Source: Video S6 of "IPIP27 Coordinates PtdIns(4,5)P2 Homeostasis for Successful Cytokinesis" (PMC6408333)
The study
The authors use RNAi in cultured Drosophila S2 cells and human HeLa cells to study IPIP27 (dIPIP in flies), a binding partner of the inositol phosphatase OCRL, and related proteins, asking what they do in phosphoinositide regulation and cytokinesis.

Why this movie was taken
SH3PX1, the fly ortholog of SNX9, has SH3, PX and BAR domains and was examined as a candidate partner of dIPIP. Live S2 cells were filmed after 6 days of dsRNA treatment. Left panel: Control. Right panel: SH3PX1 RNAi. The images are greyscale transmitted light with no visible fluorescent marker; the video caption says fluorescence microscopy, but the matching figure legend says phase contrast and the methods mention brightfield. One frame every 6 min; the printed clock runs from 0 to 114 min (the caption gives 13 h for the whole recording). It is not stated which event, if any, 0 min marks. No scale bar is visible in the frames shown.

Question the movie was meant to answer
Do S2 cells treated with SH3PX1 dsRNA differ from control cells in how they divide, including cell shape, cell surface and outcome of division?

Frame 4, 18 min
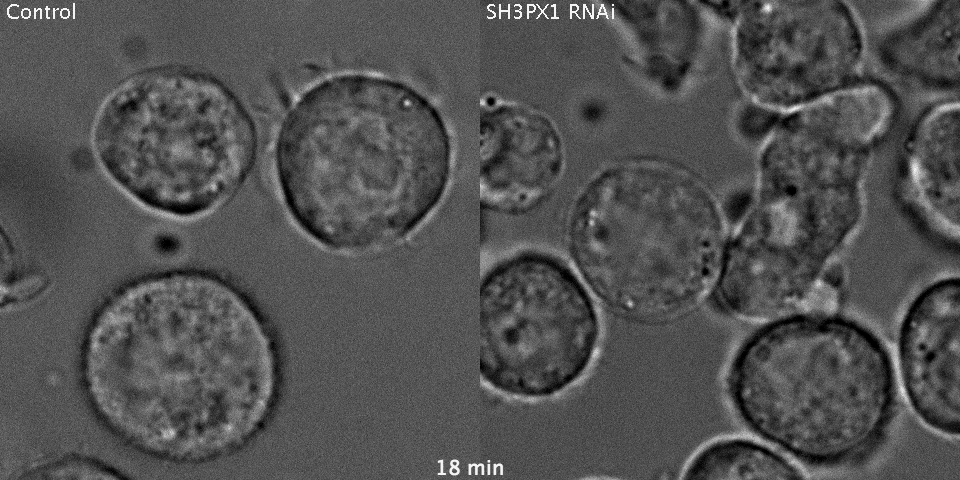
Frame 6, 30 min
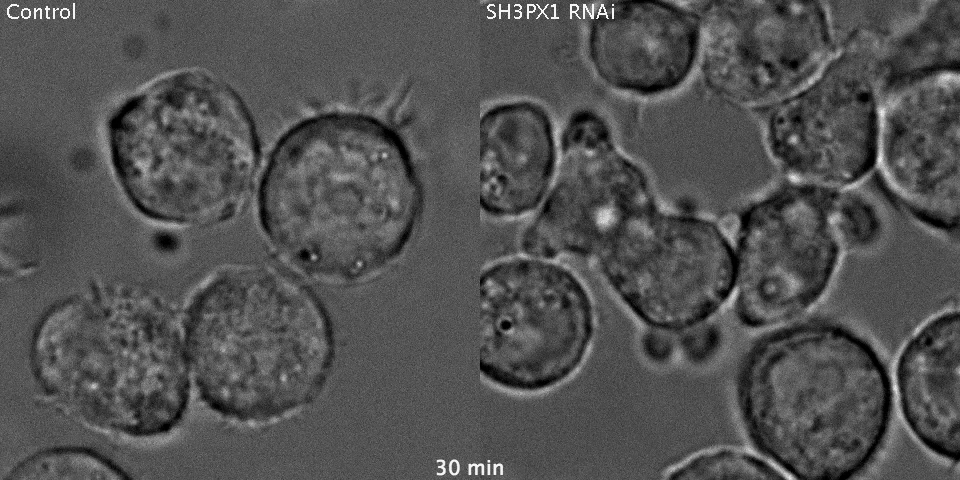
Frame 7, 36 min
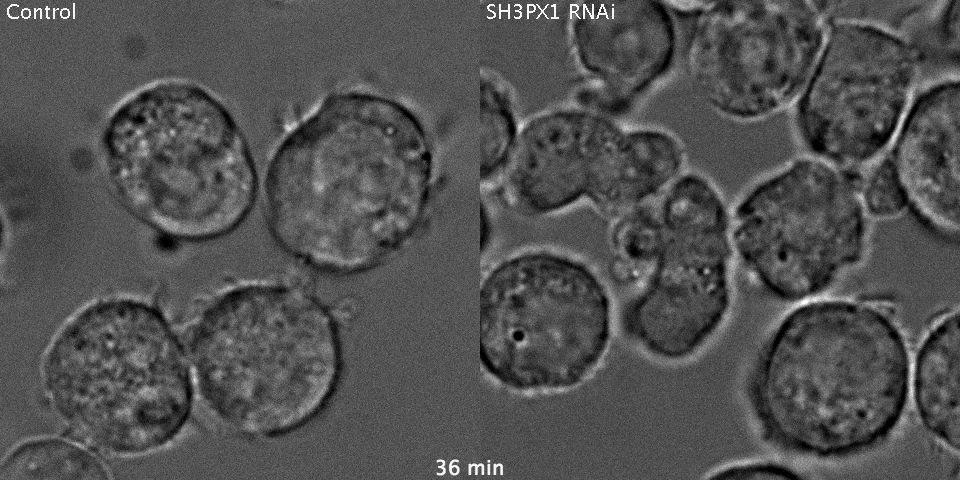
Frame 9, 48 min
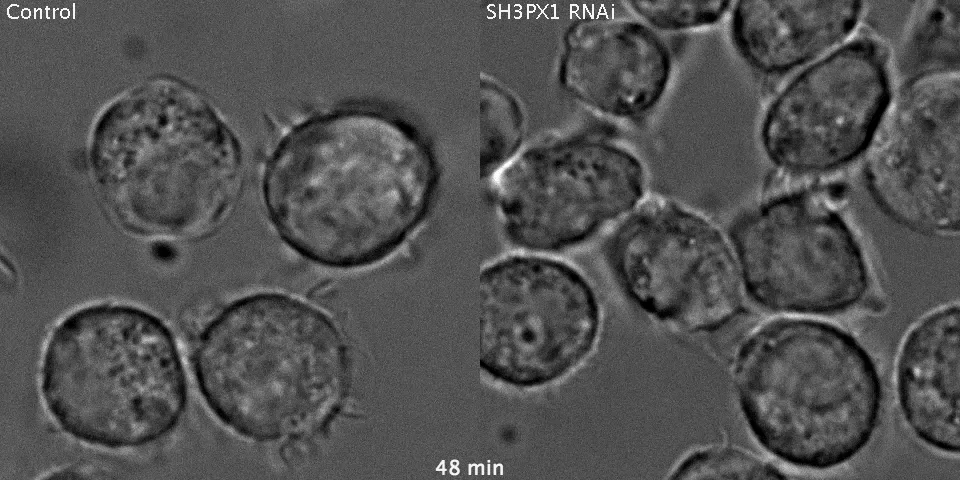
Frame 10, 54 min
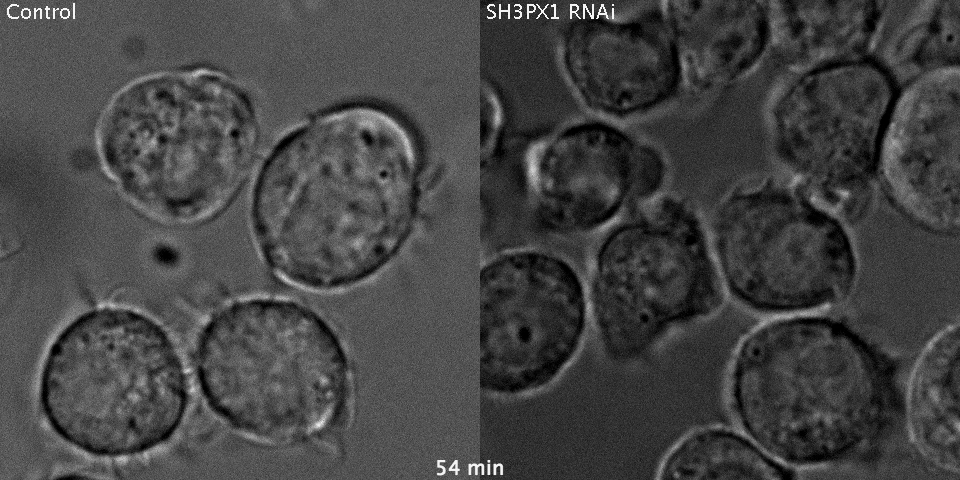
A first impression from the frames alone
Each new daughter is itself constricted into two organelle-filled lobes, as if extra furrows formed outside the equator. Seen: at 36 min the second RNAi cell is a bent chain of about four bodies, each daughter carrying its own waist. The lobes contain granules, unlike the clear lobe on the first cell at 18 min. By 42-48 min the waists have mostly gone. Established: dividing cells with an unstable polar cortex can push cytoplasm back and forth between lobes. Inference: besides passive blebs, there may be transient ectopic constrictions, perhaps active cortex no longer confined to the equator. This is a different failure from membrane detachment and should have different markers.

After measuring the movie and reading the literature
Dividing cells briefly kink into several lobes
In one film, both dividing fly cells lacking SH3PX1 made daughters that were briefly bent and dented before rounding up; this looks like a large form of the surface blebbing the authors already report, and whether extra division furrows are involved is untested.

The decisive test, myosin, anillin and DNA at the waists of SH3PX1-depleted cells, cannot be run here: the movie is unlabelled, with one frame per 6 min. The extra-furrow idea therefore stays untested, and the shape measurements lean against furrow-like necks.

The first reader saw each daughter of the second RNAi cell pinched into two lobes. A transient deformation is there. All 3 RNAi daughters measured at this stage, from 2 of 2 dividing cells, are elongated (aspect ratio 1.8-2.4) with dents of 12-16 px; 0 of 3 control daughters have dents. The first RNAi cell, which the reader contrasted with this one, does it too, at 24 min. The upper daughter has lost its dent by 42 min and the lower by 48 min, by eye.

'Constricted into two organelle-filled lobes' goes too far. No unjittered outline of these three daughters contains a true neck, and jittered ones do so in 6-10 of 30, whereas the real furrow does in 30 of 30. The lower waist is mainly a one-sided notch at a bleb cluster. One of four lobes is smooth, though that texture measure is weak. An earlier outline method separated RNAi from control poorly.

Similar large lobes appear in one cell each of three other movies, from related depletions: dIPIP in mmc2 and mmc4, IPIP27A in mmc5. Controls are not perfectly smooth: the mmc4 control has a bulging daughter at about 42-49 min, and the drug-treated mmc6 control is irregular.

The stand-in for mechanism is one dIPIP cell with an F-actin reporter. Its lobes are rounded bulges around a central focus. Actin is bright at 4 of 5 sampled notches or necks, which favours constriction, but many lie near the equatorial focus or between folded cortex, and one is not enriched. Myosin and anillin were filmed only in a cell that did not become lobed. I favour broad cortical bulging (inference, about 70%) over active extra constriction (about 18%) or overlap (about 12%).

The paper prints this frame in Fig. 7E ('24 min'), with an arrowhead on the same daughter, and scores the class as plasma-membrane blebbing; Figs. 3 and S3 show comparable cells. I found no mention of bilobed daughters. Transient equatorial bulges were already described in S2 cells lacking dLRCH. What is left as new is small: the measured dents of whole daughters in two cells.

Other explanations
1. Active constrictions outside the equator, about 0.18. For: in the mmc4 dIPIP cell utrophin maxima are 119 and 129 at two notches against 67 and 80 on lobe cortex (frame 2), 151 at a neck against 54-81 on lobes (frame 3), 119 at one notch against 67-88 (frame 6). Against: another notch in frame 6 reads 44; one cell, another gene, hand-picked points, several close to the equatorial focus (112-165), and doubled cortex adds signal. In mmc3 dIPIP, myosin and anillin sit on internal rings and one-sided clusters, without extra bands, but that cell is not lobed.
2. Overlap with neighbours or out-of-plane folding, about 0.12. For: one plane, crowded cells, daughters turning between frames. Against: an almost continuous rim and halo round each daughter at 36 min.
3. Cytoplasm oscillating between lobes: not testable at 6 min; the shape is clear in only one or two frames per daughter.

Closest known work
Nearest: PMC6408333 (source, opened): same frames, called blebbing. Left as new: only that the deformation involves whole daughters, with measured dents. PMC2923620 (opened): dLRCH depletion in S2 cells gives short-lived bulges of the dividing cortex, also equatorial, and most cells complete division; Moesin loss gives longer-lived ones. Differs: other genes, visible already in prometaphase. PMC3758542 (opened): excess Syndapin makes cytoplasm balloon out at telophase; overexpression, with furrow failure. PMC6933522 (opened): CLIC1/4 loss, abnormal polar blebbing in mammalian cells. PMC4728355 (opened): SH3PX1 loss in S2 cells impairs lamellipodia; no division phenotype in the matched passages. The original Moesin/Slik papers were not found.

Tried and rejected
Edge snapping with straight-axis widths separated bent daughters poorly from controls and its control outlines were jagged; replaced by hull dents and inscribed necks, which find the true furrow in 30/30 outlines. A first version gave no output. Texture is weak because background read high. One utrophin sample (frame 3, right daughter cortex, 19) missed the rim and is not used. mmc3 was checked as a direct myosin/anillin test but its cell is not lobed. Outlines and sample points were placed by one observer, not blind; 3 px jitter does not cover a wrongly read border.

